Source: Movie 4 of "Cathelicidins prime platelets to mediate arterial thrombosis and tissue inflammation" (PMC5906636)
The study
The authors ask whether cathelicidins, antimicrobial peptides found in neutrophils and other leukocytes (LL-37 in humans, CRAMP in mice), affect platelets, arterial thrombosis and inflammation.

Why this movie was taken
It shows one living, anaesthetised mouse whose bone marrow was replaced with marrow from Cramp-/- donors (ko->wt), so its blood cells lack CRAMP. Movie 3 is the matching wild-type chimera (wt->wt). The exposed common carotid artery was injured from outside with ferric chloride (10%, on filter paper for 4 min), then rinsed. Blood cells were labelled in vivo with the fluorescent dye DiOC6, injected before injury, so that thrombus could be seen. Single panel, greyscale, intravital epifluorescence time-lapse. The methods give 1 image per second and 60 min of monitoring; how much of this the file covers is not stated. The first frame's clock reads 00:02:12.061, its zero point is not explained, and the last frame shows no clock. No scale bar is visible in the first or last frame.

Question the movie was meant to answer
When blood cells lack CRAMP, does thrombus form in the injured artery, and how do its size and its filling of the vessel change over time?

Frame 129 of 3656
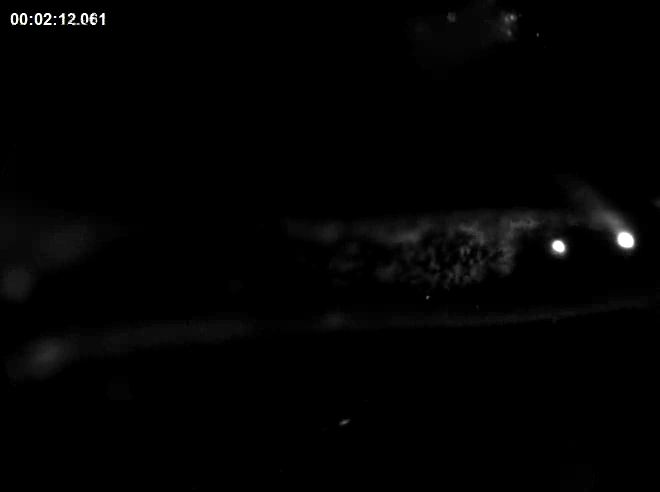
This is a mouse common carotid artery whose vessel-wall cells can still make CRAMP but whose circulating cells come from Cramp-/- marrow, so neutrophils arriving at the injury carry none to release. Intact endothelium normally keeps platelets quiet with nitric oxide, prostacyclin and surface ADP breakdown. In other work, ferric chloride damages or strips this lining by oxidation and exposes the matrix beneath, and tissue factor (PMC4116643). Platelets then tether, activate and recruit more platelets through ADP, thromboxane and thrombin, while fibrin stabilises the mass. Leukocytes join it and can amplify activation; the experiment tests whether their cathelicidin is part of that help.

The artery runs lengthwise here between two faint wall lines. DiOC6 accumulates in membranes and mitochondria of platelets and leukocytes, so the dim, mottled patch that starts at one wall and reaches about mid-width is probably a thin layer of adherent cells on the injured stretch, though stained wall tissue could contribute. A narrower version of it is already there when recording starts, so adhesion began earlier. The patch is uneven and the far side of the vessel stays dark, so no dense, occluding thrombus is evident. Single-plane epifluorescence cannot give its depth. The clock reads zero at the first recorded frame, so 2 min 12 s is recording time, not necessarily time since injury.

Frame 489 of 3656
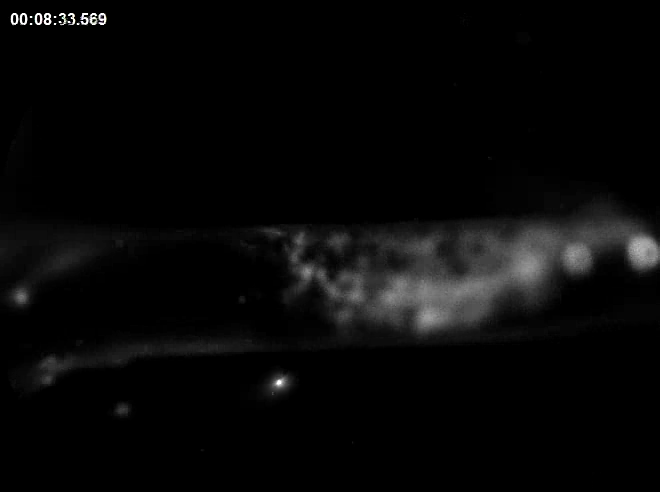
Platelets are building a real thrombus on the injured wall even though the blood cells lack CRAMP, so this peptide from blood cells is not essential for starting one here. Between 2 and 5 min on the clock, small separate clumps appear and brighten in place beside the first patch, lengthening it along the artery. This suggests platelets anchor at several exposed matrix sites, then recruit neighbours, probably through ADP, thromboxane and thrombin. The clumps then partly merge, and strands extend across the vessel, nearing the opposite wall by about 7.5 min. Such steady growth makes stained wall tissue alone an unlikely source of the earlier patch.

Dark gaps persist, so aggregation is still patchy, and spanning the width in projection does not prove that flow has stopped. The smoother look at 8.5 min mostly reflects refocusing, not sudden compaction. In the matching wild-type chimera, a dense mass already fills most of the imaged width by about 8 min of recording, covering roughly four times the area seen here at the same low brightness cut-off. Growth therefore looks slower here, but with one animal each and unknown delay and exposure before recording, this cannot yet be put down to CRAMP.

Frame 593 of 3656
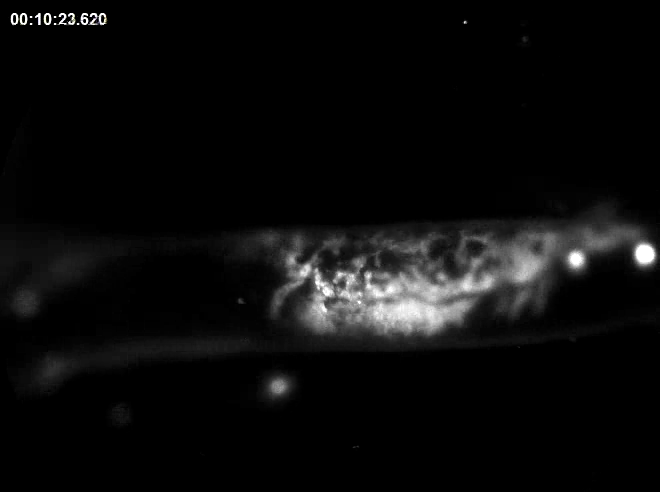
The thrombus is now thickening more than lengthening: platelets keep adding to the mass already anchored, while its extent along the artery grows only slightly, probably because exposed matrix and local thrombin confine it to the injured stretch. At matched focus, the part nearest the far wall is denser by 9.2-9.4 min than about 40 s earlier. At one end, finger-like extensions reach into the dark lumen. At the other, a thin curved arm grows out between about 8.8 and 9.3 min, with a hazy deposit filling in beside it, so new platelets are also binding at the edge of the mass. Much of the later sharpening and some of the brightening come from refocusing, so they are not a measure of sudden platelet capture.

The aggregate remains porous. A mesh with dark holes borders one wall, and a lengthwise cleft separates it from the dense part. The gaps may hold plasma, unlabelled red cells or fibrin, which DiOC6 would not reveal; residual flow through them is possible but not shown. From about 9.8 min the outer contour changes little apart from that end, and no large piece visibly breaks away. Occlusion is still unproven.

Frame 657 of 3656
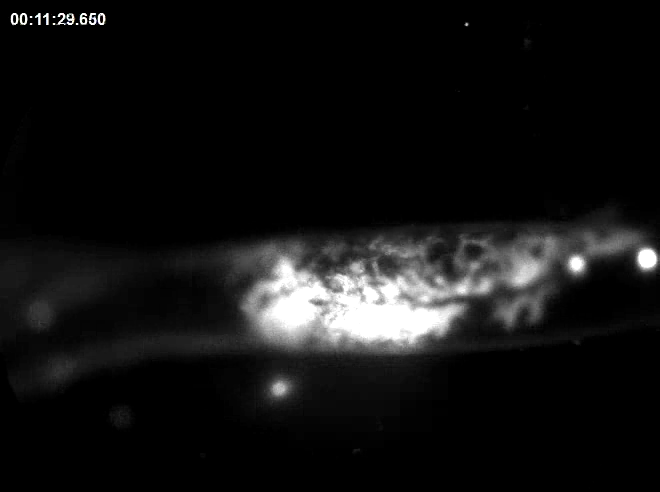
Platelet accumulation has picked up again, mostly at one end of the thrombus, without CRAMP from blood cells. Over about 66 s, the hazy area beside the curved arm fills into a dense lobe. The arm itself thickens, shifts outward and largely merges with the lobe, carrying the thrombus farther along the artery. The nearby wall mesh and the opposite end of the dense core hardly move, so this is local growth rather than the whole clot sliding. The earlier impression that length had nearly settled was therefore only a pause.

New platelets are probably binding to already activated platelets, through fibrinogen bridges and local ADP and thromboxane, rather than needing fresh matrix. Local flow may favour this end, but its direction is not visible.

The core also brightens at similar focus, consistent with packing or added depth, though saturation prevents measuring how much. The wall mesh stays porous, and a dark cleft remains between lobe and core. At the other end, the fingers coarsen into a branched clump, leaving dark lumen around it, so complete filling is not shown.

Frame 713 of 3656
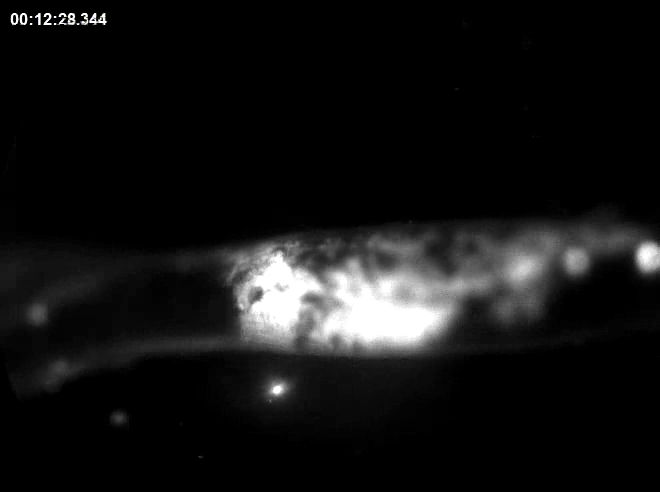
The growing end of the thrombus is now filling the artery's width rather than advancing far along it. In about 59 s, the lobe becomes denser and nearly reaches both walls in projection, ending in a blunt front; only thin strands beside one wall reach slightly farther. Platelets are probably still joining activated neighbours, without CRAMP from blood cells. However, focus moves toward this end, so some of the new crispness and brightness is optical.

The arm and lobe enclose a small dark pocket, so their merger is less complete than I described. The cleft between lobe and core also stays open, and dark branches from it toward the nearer wall become clear by about 12 min. They could be plasma or red-cell-filled channels, or a split from clot contraction; refocusing may simply have revealed them.

The core's dip and recovery in brightness is not platelet loss and return, as its outline barely changes. The opposite end blurs without clear growth, and dark lumen remains there, so occlusion is still unproven.

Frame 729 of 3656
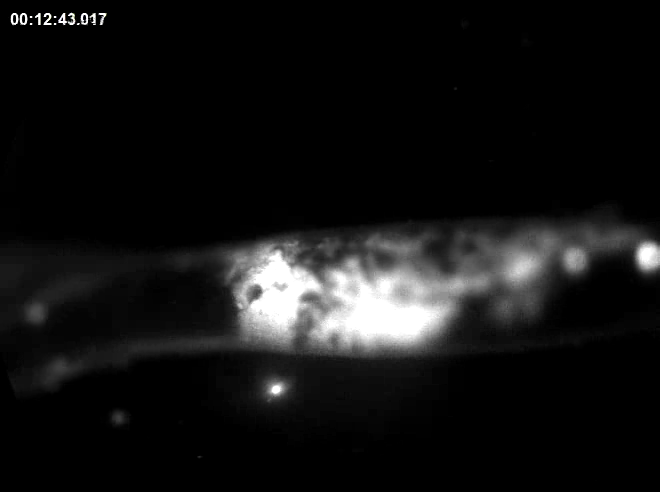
The thrombus does not measurably grow, retract or shed a piece over these 15 s, so any platelet addition is too slow or too deep to see here. The lobe's blunt front keeps its position almost against both walls. Its enclosed dark pocket, the cleft beside the core and the porous wall mesh all persist, so the aggregate is holding its shape without CRAMP from blood cells, probably through fibrinogen bridges between platelets and some fibrin.

Midway, the branched clump at the opposite end sharpens into two rounded lobes and the core brightens, but both return to nearly their starting appearance within about 7 s. Because they change together and stay in place, a brief focus shift, perhaps from breathing or vessel movement, explains this better than platelets arriving and leaving.

The persistence of the cleft makes a purely momentary focusing effect less likely, but does not show whether it carries blood. Dark lumen remains around the branched clump, so occlusion is still unproven.

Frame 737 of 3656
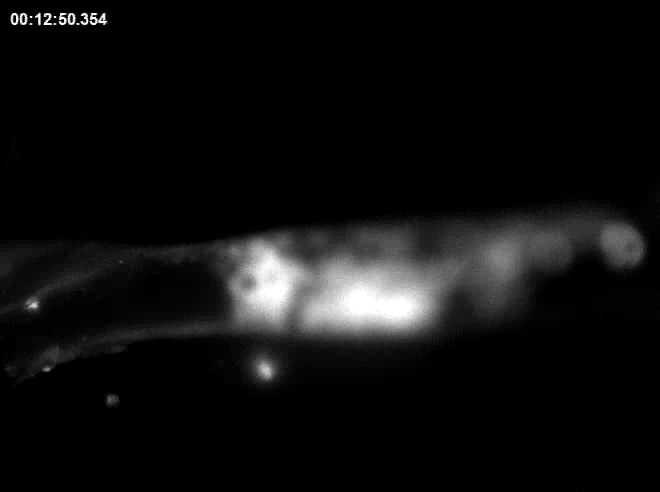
The thrombus shows no clear growth, contraction or breakup over these 7 s; what changes abruptly is the view of the whole preparation. The speck and other landmarks outside the artery jump by unequal amounts and end up about 3-5% closer together, so the tissue or the optics was disturbed, probably by handling, wetting or refocusing. The clot did not slide along its wall. At the same time haze outside the artery falls to about a tenth, and focus leaves the clot, so its smoother, dimmer look is neither platelet loss nor sudden packing, and the artery's slightly narrower appearance is not reliable evidence of constriction.

The enclosed pocket and the cleft between lobe and core remain visible through the blur. This favours real platelet-poor gaps over fine surface texture, though not necessarily channels carrying blood. The finer wall mesh can no longer be judged.

The new focus sharpens the vessel wall beyond the lobe's blunt front, where the lumen stays dark with no comparable large aggregate. Dense platelet accumulation therefore still stops abruptly there, probably because activating signals and exposed matrix are concentrated near the injury. Unlabelled red cells would also look dark, so this neither shows flow nor settles occlusion.

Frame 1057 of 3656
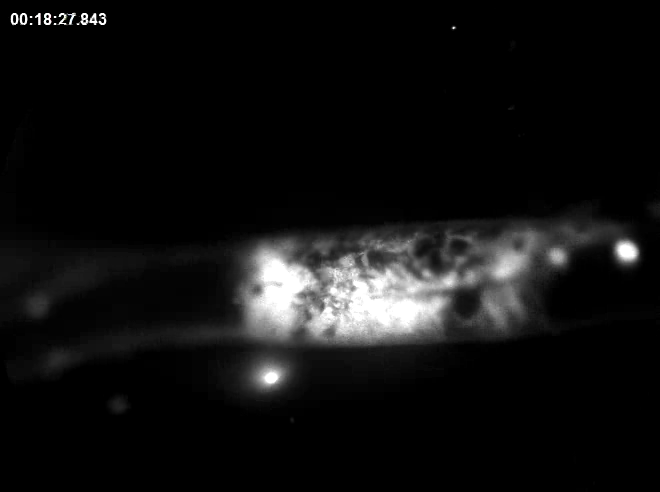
The thrombus has stopped spreading along the artery and is slowly filling in within its borders, still without CRAMP from blood cells. Over about 5.5 min, the lobe's blunt front gains no ground relative to the bright speck outside the vessel. Front growth has therefore stalled, perhaps because flow delivers fewer platelets or activating signals fade; neither is visible.

The main change is at the opposite end. The branched clump broadens toward the nearer wall, and by about 15 min it and the core largely surround a rounded dark space, closed off at the wall by a thin bridge. Platelets probably bridged this gap, although refocusing sharpens its edge. The cleft beside the lobe, earlier a fairly continuous band, now looks like a broken network. Some infilling is likely, but sharper focus also reveals more of its strands. A soft-edged shadow crosses the core and then the lobe at about 13.8-14.2 min and both return unchanged, so this dimming is not platelet loss.

The larger holes in the wall mesh stay in place, marking stable platelet-poor spaces. From about 15.6 min, the overall shape barely changes and no large piece breaks away. The mass nearly spans the artery in projection, but occlusion is still unproven.

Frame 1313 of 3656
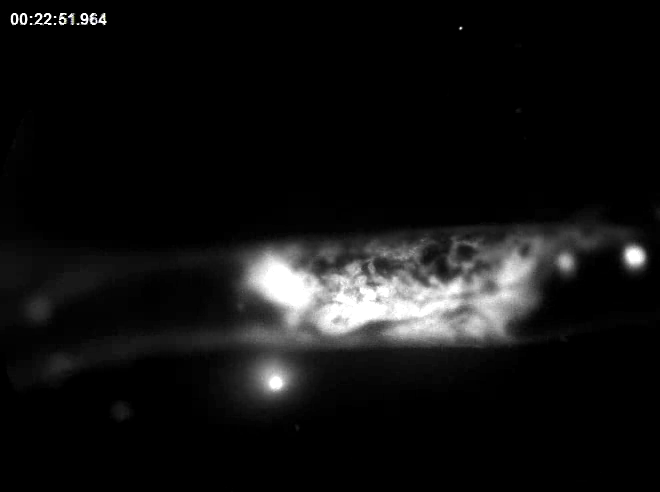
The thrombus is now being remodelled: it opens along the wall beside the outside speck while closing a gap inside. Little changes until about 19.2 min. By 21.4 min the lobe has lost its corner against that wall, and its blunt front becomes an oblique wedge. A dark slit also appears between part of the core and the wall by about 21.2 min. It is not a steadily widening gap: from about 21.9 min the strip between core and wall dims and brightens again within one or two sampled frames, about 7 s apart. The wall mesh is about equally sharp at 18.5 and 22.9 min and its large holes stay put, so refocusing alone cannot explain the lost corner.

Meanwhile the rounded dark space narrows by 20.7 min and is largely gone by 22.1 min, as the core and branched clump join. Platelet actomyosin pulling on fibrin and neighbouring platelets could draw the mass together and off the wall. Flow may instead have eroded platelets there while others filled the space; no departing fragment is seen, but a fast one could be missed. The rapid flicker is too quick and reversible for repeated loss and regrowth; loosely attached material moving with the vessel, or in and out of focus, is likelier. Complete, stable filling is now less likely, though flow remains unseen.

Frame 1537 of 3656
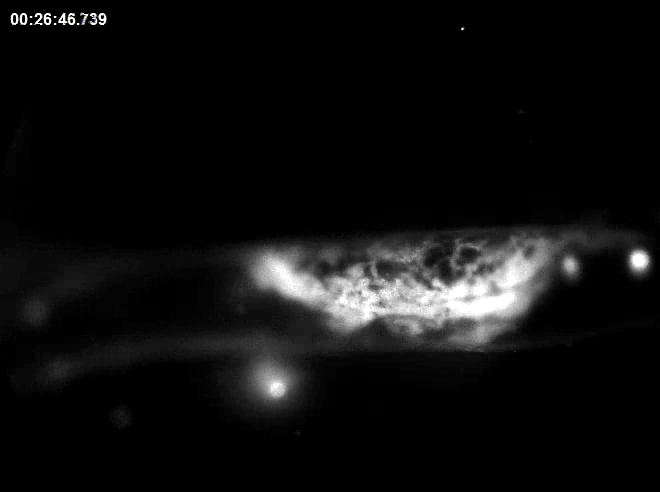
The side of the thrombus facing the wall next to the outside speck is becoming loose and mobile, and it is slowly losing platelet mass. Several times, near 23.0, 24.3, 26.0 and 26.5 min, the strip between core and wall dims by a third to a half or more within about 7 s and then refills, while the wall mesh stays similarly bright. It is brighter when the opposite wall lies closer to the anchored mesh and dimmer when the two move apart, a swing of about 6% of the artery's width. Artery pulsation, breathing or brief changes in flow probably move or compress this loose material, so each dimming is not a separate round of embolisation and regrowth.

Beneath the flicker there is a real trend. By 25.5 min a clump lies partly isolated beside the core, from about 26 min the dark phases become deeper, the lobe thins to a narrow oblique band and the opposite end tapers. The large mesh holes keep their places, so that side remains anchored. Because the lobe narrows and dims rather than becoming denser, platelet detachment looks likelier than the contraction I suggested, though contraction may contribute; neither flow nor a departing fragment is visible. The matching wild-type thrombus also begins to open at about 26 min, so loss of filling is not peculiar to blood cells without CRAMP.

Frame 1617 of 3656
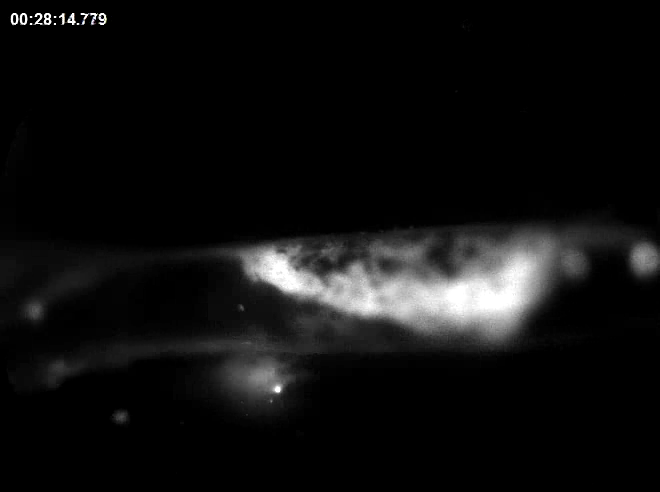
The thrombus loses a piece of its exposed edge while loose material beside it keeps shifting. Up to about 27.3 min the protruding corner between lobe and core reaches toward the wall and the slit beside the outlying clump looks filled. Within about 7 s, by 27.4 min, the whole strip between core and wall dims to roughly half or less. It partly brightens again by 27.5 min, but the corner does not return, leaving a smoother slope from lobe to core. The brightening belongs to the same vessel-linked flicker as before; the corner's lasting absence at similar focus is real loss. Flow probably swept away or folded back weakly bonded platelets, though neither flow nor a departing fragment is visible.

The edge is not clean: hazy patches brighten in the strip between about 27.9 and 28.1 min, probably sparse platelets, a loose flap or deposits at another depth. The final blur is a focus change and hides them. The opposite wall's mesh keeps its large holes until focus leaves it, so that side stays anchored.

The dark space tapers toward the branched-clump end, where the mass still approaches the wall. Whether this edge is less stable than with CRAMP-containing blood cells cannot be told from this animal; the matching wild-type thrombus is opening over the same minutes.

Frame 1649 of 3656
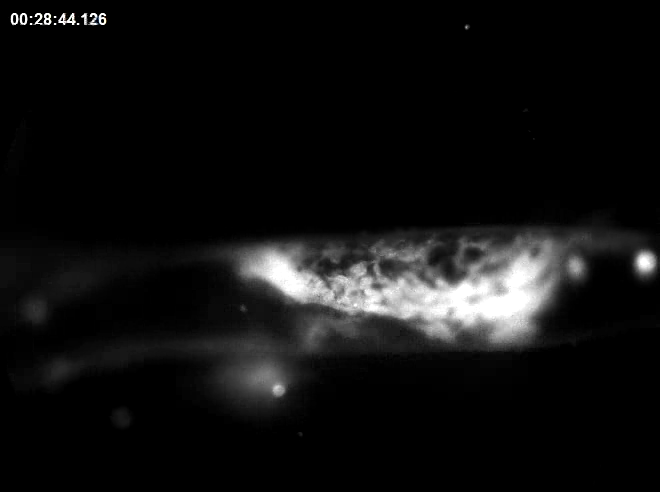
Loose material in the strip facing the wall beside the outside speck becomes visible again; little of this shows fresh platelet capture. Between about 28.5 and 28.7 min, the core's dim fringe brightens into uneven clumps, and a faint separate patch becomes distinct in the dark space. Patches in nearly the same place were already visible at 28.1 min, and the anchored mesh and opposite wall again move slightly closer together as the strip brightens. The mesh is similarly sharp at 28.4 and 28.7 min, so refocusing alone is unlikely to explain the change. Existing platelets held in a loose flap or on residual adhesive sites, shifting with the vessel, fit best; a small amount of new binding to activated neighbours remains possible.

The initial sharpening is optical, and it shows that blur exaggerated the smoothness of the core's edge. The large mesh holes return in their old places, so the anchored side has held. Dark space remains between the patch and the lobe, so the exposed side is at most partly filled, and flow is still not visible.

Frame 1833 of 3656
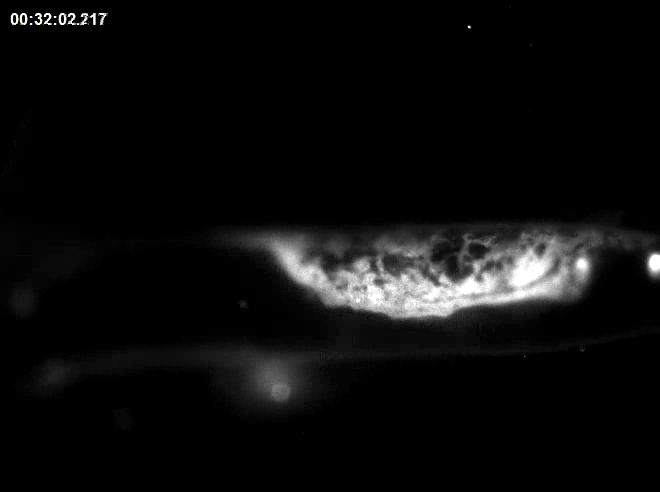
The thrombus is shrinking back to a mass anchored along one wall, as platelet loss now outpaces rebinding on its exposed side. The strip that had been swinging between bright and dim stays low from about 29 min, at roughly half its brightest earlier level or less. The separate patch has faded by about 29.3 min, and by about 29.8 min the branched-clump end no longer reaches the opposite wall. A spike left on the core shortens, briefly bulges again near 30.9 min and is almost gone by 31.4 min, while another hazy patch comes and goes. The lobe's tip also recedes, leaving a smooth, convex edge.

Focus shifts, but this edge stays sharp and the mesh holes stay put, so the loss is real. Flow probably strips protruding, weakly bonded platelets and folds others toward the branched-clump end, which stretches into a low band; contraction may contribute. A continuous dark lane now passes the whole thrombus in projection, and the core covers about two-thirds of the artery's projected width. Complete occlusion is therefore unlikely, although flow itself remains unseen. The matching wild-type thrombus has also opened a lane along this side by about 29 min, so the opening alone cannot be blamed on missing CRAMP.

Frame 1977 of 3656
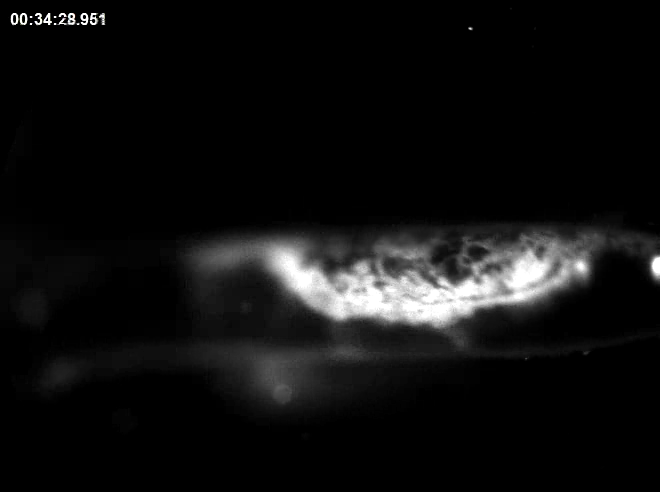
Platelet loss has paused along most of the exposed edge, and small deposits are becoming visible there, so the shrinkage I described was not a one-way decline. A faint nub appears on the core by about 32.4 min, a dim clump occupies the lane below it from about 33.3 min, and by 34.5 min a thin strand reaches the wall beside the outside speck. The clump fades and reappears every sampled frame or two, brightening when the opposite wall lies closer to the clot, but its bright phases grow stronger toward 34.5 min, so some real accumulation is likely. A second hazy patch brightens on that wall near the lobe. Platelets are probably catching on activated neighbours and residual adhesive sites, although a loose flap of clot stretched across the lane would look similar.

Turnover remains local: the branched-clump end loses its blunt corner and tapers, while the mesh holes stay put on the anchored side. Haze also thickens along that wall beyond the lobe, perhaps a thin platelet layer, but late defocus exaggerates it and the core's brightness. The strand interrupts the continuous dark lane only faintly, so occlusion has not been re-established.

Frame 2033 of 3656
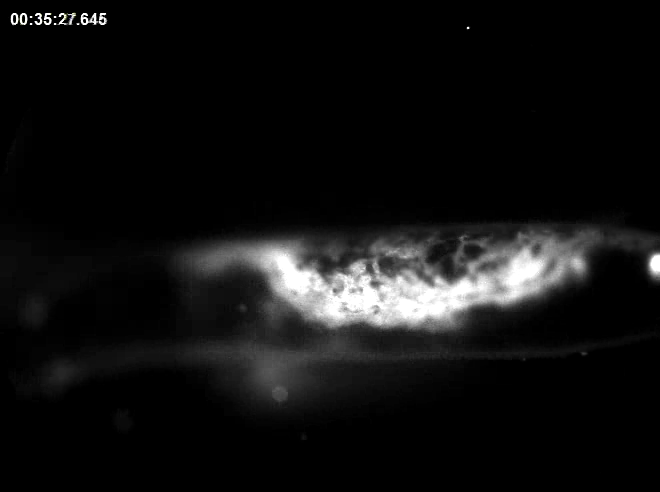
The thrombus keeps its main mass over this minute, and the loose deposits in the lane come and go together without closing it. The strand, a clump beside the lobe, a patch on the wall near the outside speck and a hazy column beyond the lobe are all distinct at about 34.85 min, nearly gone at 34.97 min, and back in the same places at 35.1 min before fading again. The lane's brightness changes two- to threefold each time, while the anchored mesh changes by less than a fifth. The deposits brighten as the opposite wall comes closer to the mesh, so vessel pulsation, breathing or fluctuating flow probably moves persistent, loosely held platelets into and out of view. Repeated tearing and complete regrowth within 7 s is unlikely, although the strand itself is fainter after 35.2 min and may have been partly lost.

The focal plane also shifts and shows small pits inside the core, so what looked solid contains platelet-poor gaps; nothing shows that they have just opened. The haze beyond the lobe follows the same rhythm, so its brightening is not a steady thickening. The anchored mesh holds. The lane is mostly dark in the dim phases and partly crossed by faint material in the bright ones, so no firm bridge has formed.

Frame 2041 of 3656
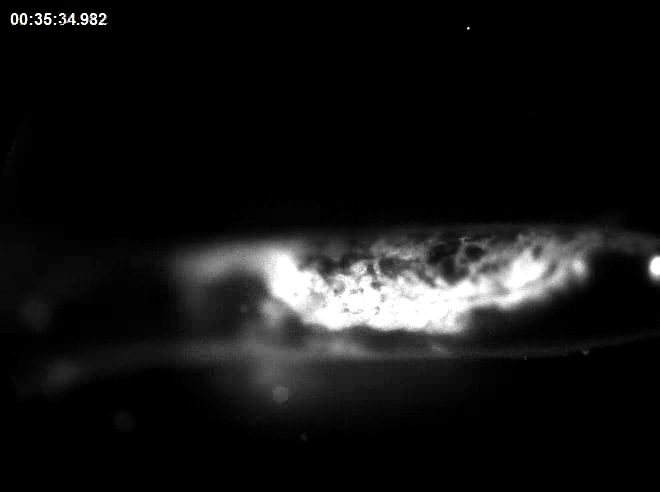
Loose platelet deposits on the exposed side become visible again, but this 7 s change is not growth. The core, lobe and haze beyond the lobe brighten, while the core's pits and the mesh holes stay in place. The change is uneven: the lane and the column beyond the lobe brighten most, and the anchored mesh by less than a tenth, so it is not simply more light over the whole field. The opposite wall also moves slightly closer to the mesh, as in the earlier bright phases. This is too fast to be platelet packing, and saturation makes the core's edge look fuller.

A clump becomes distinct against the lobe, and patches appear on the opposite wall below the core. They stand in the same places as those seen at about 34.85 and 35.1 min, so they are more likely existing deposits brought into view or pressed together by vessel movement than newly caught platelets. Their reappearance does show that a little material persists on the exposed side between bright phases. The lane between core and wall stays mostly dark, though haze near the lobe partly crosses it, so no firm bridge has re-formed.

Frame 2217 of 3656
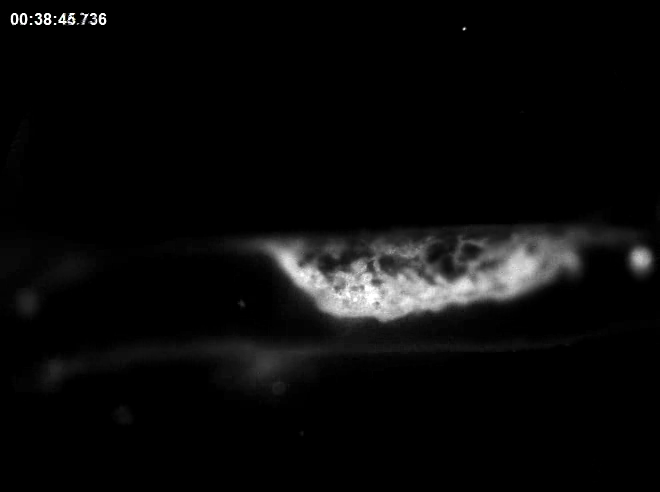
Platelets on the exposed side are again being lost faster than they are retained. Until about 36.3 min the deposits persist and flicker: the clump beside the lobe spreads into a tail along the exposed face, and the wall patches stay visible in the bright phases. The patches fade by about 36.7 min, but the field shifts and dims abruptly at about 36.4 min, so part of that fading is optical. The core keeps a blunt bulge pointing at that wall until about 37.3 min, and this shrinks to a faint fringe by 38.2 min and is gone by 38.8 min. Meanwhile the clump against the lobe and the haze beyond it disappear, leaving a smooth, oblique face.

The whole field also dims, which hides faint deposits and reveals the core's pits, so the lower brightness is not itself platelet loss. The bulge's retreat is more convincing, because the core stays similarly bright and the mesh holes similarly sharp. Flow probably strips or folds back weakly bonded outer platelets, while a more stable, perhaps fibrin-supported, base stays on its wall. The lane past the thrombus is clear again, so complete occlusion remains unlikely, although flow is unseen. In the matching wild-type animal, renewed filling at about 34-42 min was larger and lasted minutes longer.

